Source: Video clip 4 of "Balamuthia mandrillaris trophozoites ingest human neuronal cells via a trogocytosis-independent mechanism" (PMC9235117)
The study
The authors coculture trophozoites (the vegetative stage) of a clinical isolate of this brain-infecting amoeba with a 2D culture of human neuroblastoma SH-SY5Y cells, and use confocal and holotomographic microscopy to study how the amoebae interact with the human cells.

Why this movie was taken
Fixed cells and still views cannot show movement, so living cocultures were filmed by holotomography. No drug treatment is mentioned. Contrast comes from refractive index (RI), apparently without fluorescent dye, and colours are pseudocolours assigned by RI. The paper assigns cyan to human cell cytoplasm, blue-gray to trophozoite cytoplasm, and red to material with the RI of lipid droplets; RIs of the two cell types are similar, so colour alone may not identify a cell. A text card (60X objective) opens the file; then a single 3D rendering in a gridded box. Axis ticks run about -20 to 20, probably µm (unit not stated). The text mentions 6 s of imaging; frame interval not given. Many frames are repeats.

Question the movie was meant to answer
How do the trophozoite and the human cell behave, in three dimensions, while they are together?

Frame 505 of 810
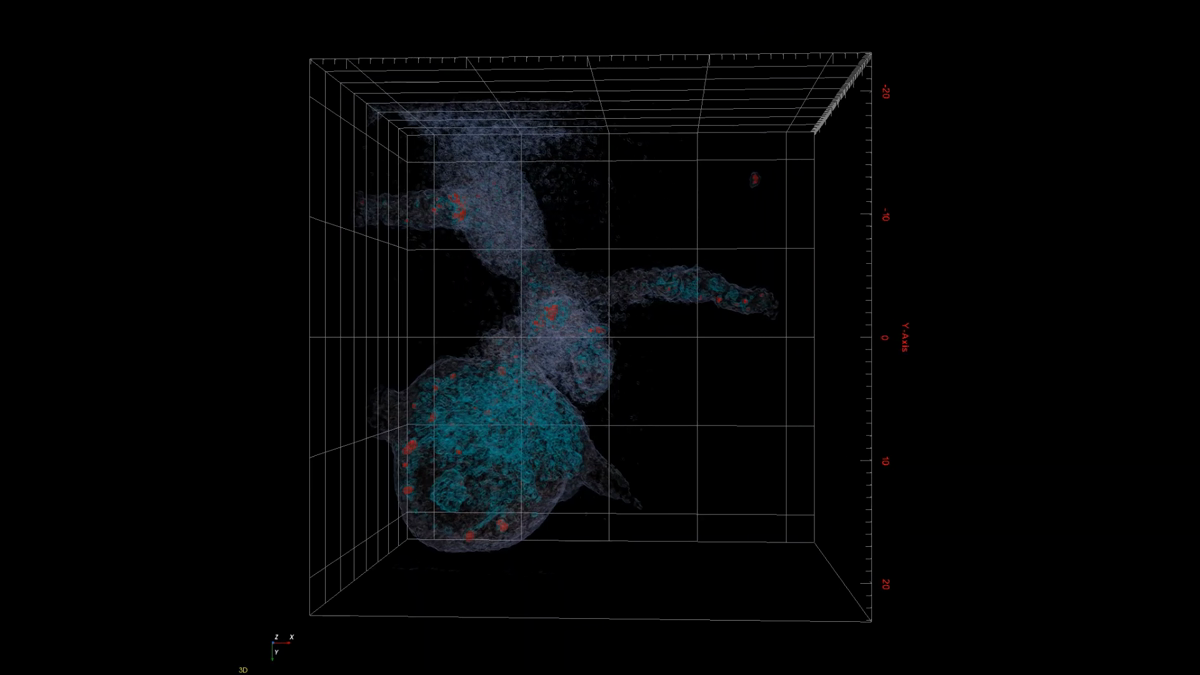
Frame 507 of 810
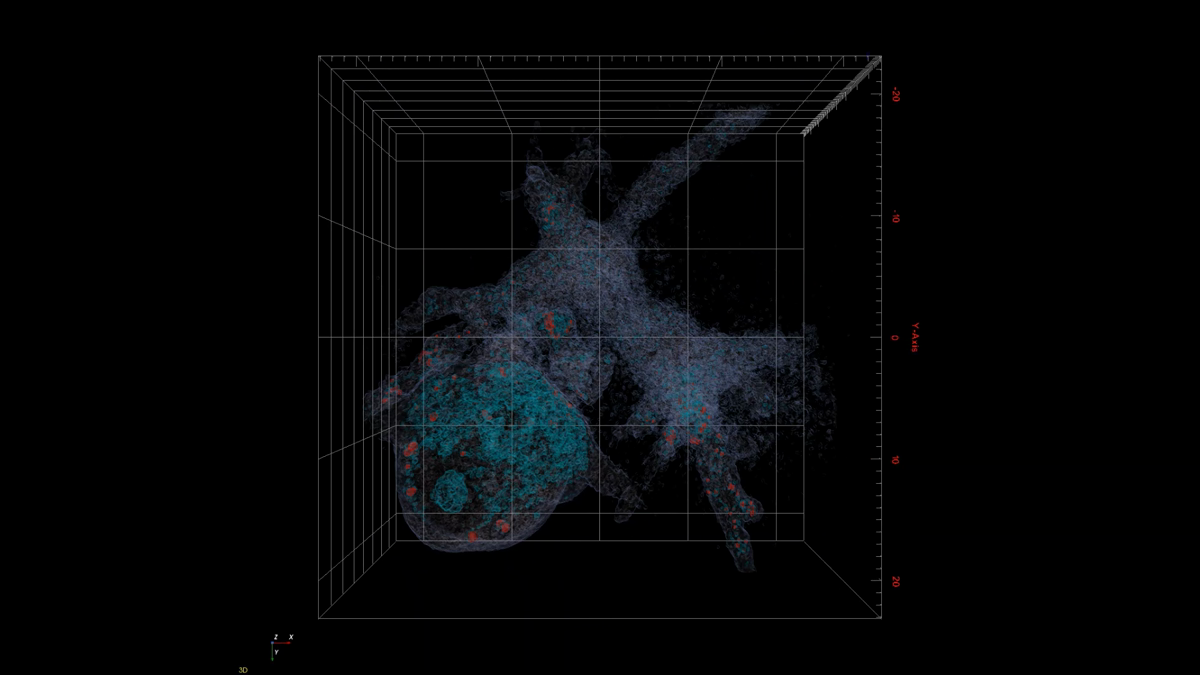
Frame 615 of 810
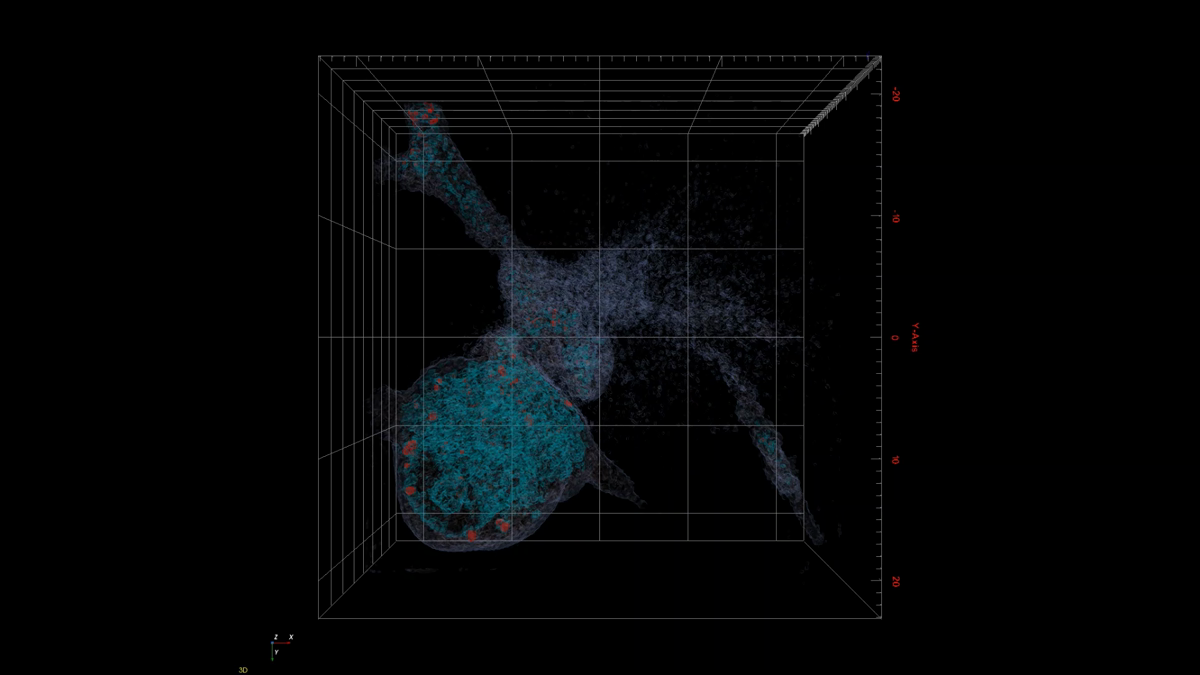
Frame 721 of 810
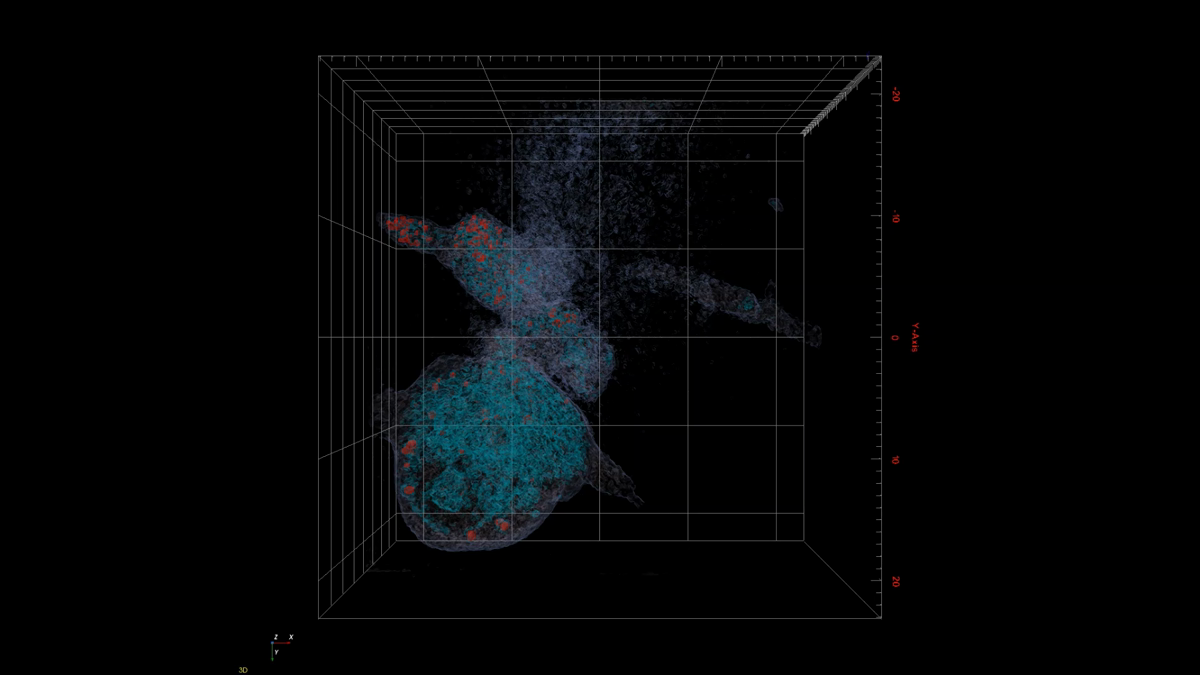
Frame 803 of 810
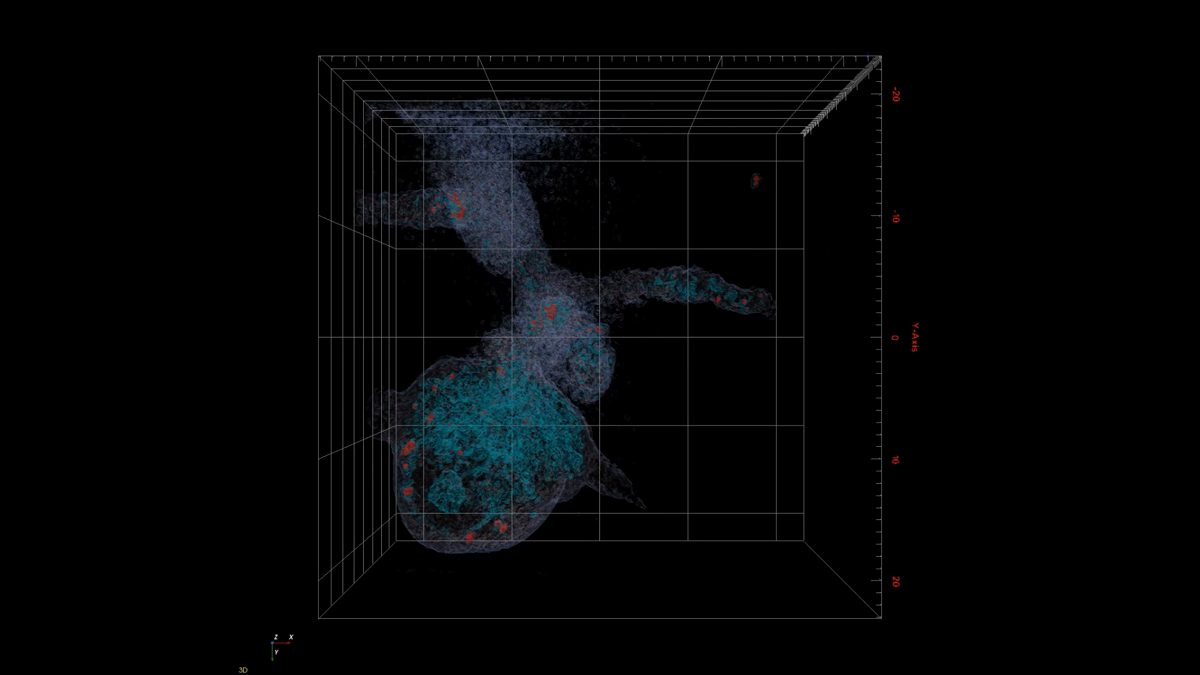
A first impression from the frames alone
The amoeba's body and branches appear to swing in one rotational direction around a nearly fixed foothold. Seen, judged by eye: about the waist, the pale main mass points down and outward past the contact at 507-575, roughly sideways at 597-615, obliquely away at 643, nearly straight away at 689-734, and tilted to the opposite side at 780-803. That is well over a quarter turn, with no clear reversal. The upper arm leans the same way round (507-575, then 597-734), the far slender arm sweeps the same way (597-780), and the newest side arm does too (757-803). The view is fixed in this interval and the rounded cell does not turn. The notes described separate withdrawals and a newly built column; one body pivoting about an anchored point explains them more simply. Inference: the attached cell swivels its free body, either searching around the host surface or passively turned by flow. The far arm bends back in the last step, so its parts are not rigidly locked together.

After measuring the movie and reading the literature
Anchored amoeba shifts its body around its foothold
In one filmed pair, an amoeba stayed fixed at one end to a human nerve-like cell while its free body moved round by roughly 100-160 degrees in the projected view, by changing shape as well as turning; the authors already describe and draw this as anchoring and twisting.

Two tests went against the first reader's stronger claim. The thick part of the amoeba goes backward in 3 of 11 steps, and the far slender arm reverses at the end, so the movement is not strictly one-way. Rotating each volume onto the next recovers imposed turns exactly but barely improves the real overlap (mean about 0.48 to 0.53); 4 of 11 steps prefer no rotation, and the best turns sum to only 70-80 degrees, so it is not one rigid body pivoting. Tracking in three dimensions would settle this and cannot be done from a rendered movie.

What remains is real. In one pair of cells, seen in twelve distinct volumes, the human cell is still to within 0.2 px while the centre of the amoeba's thick body moves from lower right to upper left about the shoulder lobe: net 122 degrees counter-clockwise on screen, or 104 and 163 about other pivots. No best-fit rotation is negative. The upper arm jumps 57 degrees and changes thickness between two volumes, so it may be two arms, and the body leaves the imaged box from mid-sequence.

The best reading is turning or bending at an anchored waist mixed with pseudopod growth, withdrawal and flow of contents. Displacement and shape change are seen; active force, rate, three-dimensional axis and purpose are untested. Passive flow is unlikely, since a nearby speck is not carried round, but that is one speck.

Of four other movies opened, only the phase-contrast clip can be compared. Its one measured amoeba reorients about a foothold but goes back and forth, net about 50 degrees of a 154-189 degree path. One-way turning is therefore repeated in 0 of 1.

The paper already reports the phenomenon: an adhering trophozoite that rotates, anchoring-to-twisting in the text, 'a rotating trophozoite' with anchoring sites in Fig. 2D from this movie, and circular arrows about the foothold in the graphical abstract. It gives no angle, reversal or rigidity test, which is all that is added here. The Fig. 2D times fit playback of the clip at an assumed 30 fps, so the stated 6 s is probably not biological time (inference).

Turning biases are known in Dictyostelium, in cells not anchored to a host. A persistent sense in anchored Balamuthia cannot be established from one cell, so the finding scores low.

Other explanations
1. One coherent body swivelling in one sense about its foothold (first reader), as main cause: about 0.12. For: net +104 to +163 deg; far arm sweeps the same way over v5-v8; all helpful rotations same sign. Against: poor rigid overlap, 3 of 11 backward steps, far-arm reversal, uncertain arm identity, clip 1 goes back and forth.
2. Independent retraction of one mass and growth of another, no turning: about 0.08. For: changes of arm identity, loss of area. Against: intermediate positions (right, upper right, up) seen in sequence; 7 of 11 steps fit better with a same-sign rotation. Not separable without 3D data.
3. Passive turning by flow or stage disturbance: about 0.03. Against: host fixed to 0.2 px; one bright speck wanders about 20-35 px per step without being carried round (793,214; 775,203; 762,185; 766,155; missed in v10; 755,180). It is a single speck, of unknown depth, possibly tethered; flow itself was not measured.
4. Rendering, clipping or projection artefact as sole cause: about 0.02. Clipping at the box edge, fuzzy reconstruction and perspective may all distort the angle, but do not create the displacement.

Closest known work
Nearest: PMC9235117 (opened; source). Same movie, same anchored rotation or twisting, also drawn with circular arrows. Left as new: only the measured angle, the small reversals and the poor fit to a rigid turn, in one cell.
PMC9312303 (opened): Balamuthia anchoring to and penetrating neurospheroids, then rounding up; no turning in the passages read.
PMC10513763 (opened): no match for twist, rotat, anchor or swing.
PMC5736583 (opened): Dictyostelium migrate with a clockwise bias (about 0.8 deg/min) and their fine protrusions rotate right-screw; different organism, not anchored to a host, many cells.
PMC2358978 (opened): free Dictyostelium tend to turn away from the last turn (zigzag); different organism, free crawling.

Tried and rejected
The first polar profile was invalid because Boolean weights saturated the histogram; replaced in a check. Automatic upper-arm tips in v7-v9 follow the clipped body and were discarded. The second amoeba cluster in clip 1 has no clear foothold to measure about. Fixed chirality was not argued: one cell, unknown viewing side. Seven literature searches found no closer report than the source; they cover openly licensed papers only. My first draft wrongly said eight searches and overstated the speck's steps; both are corrected here.

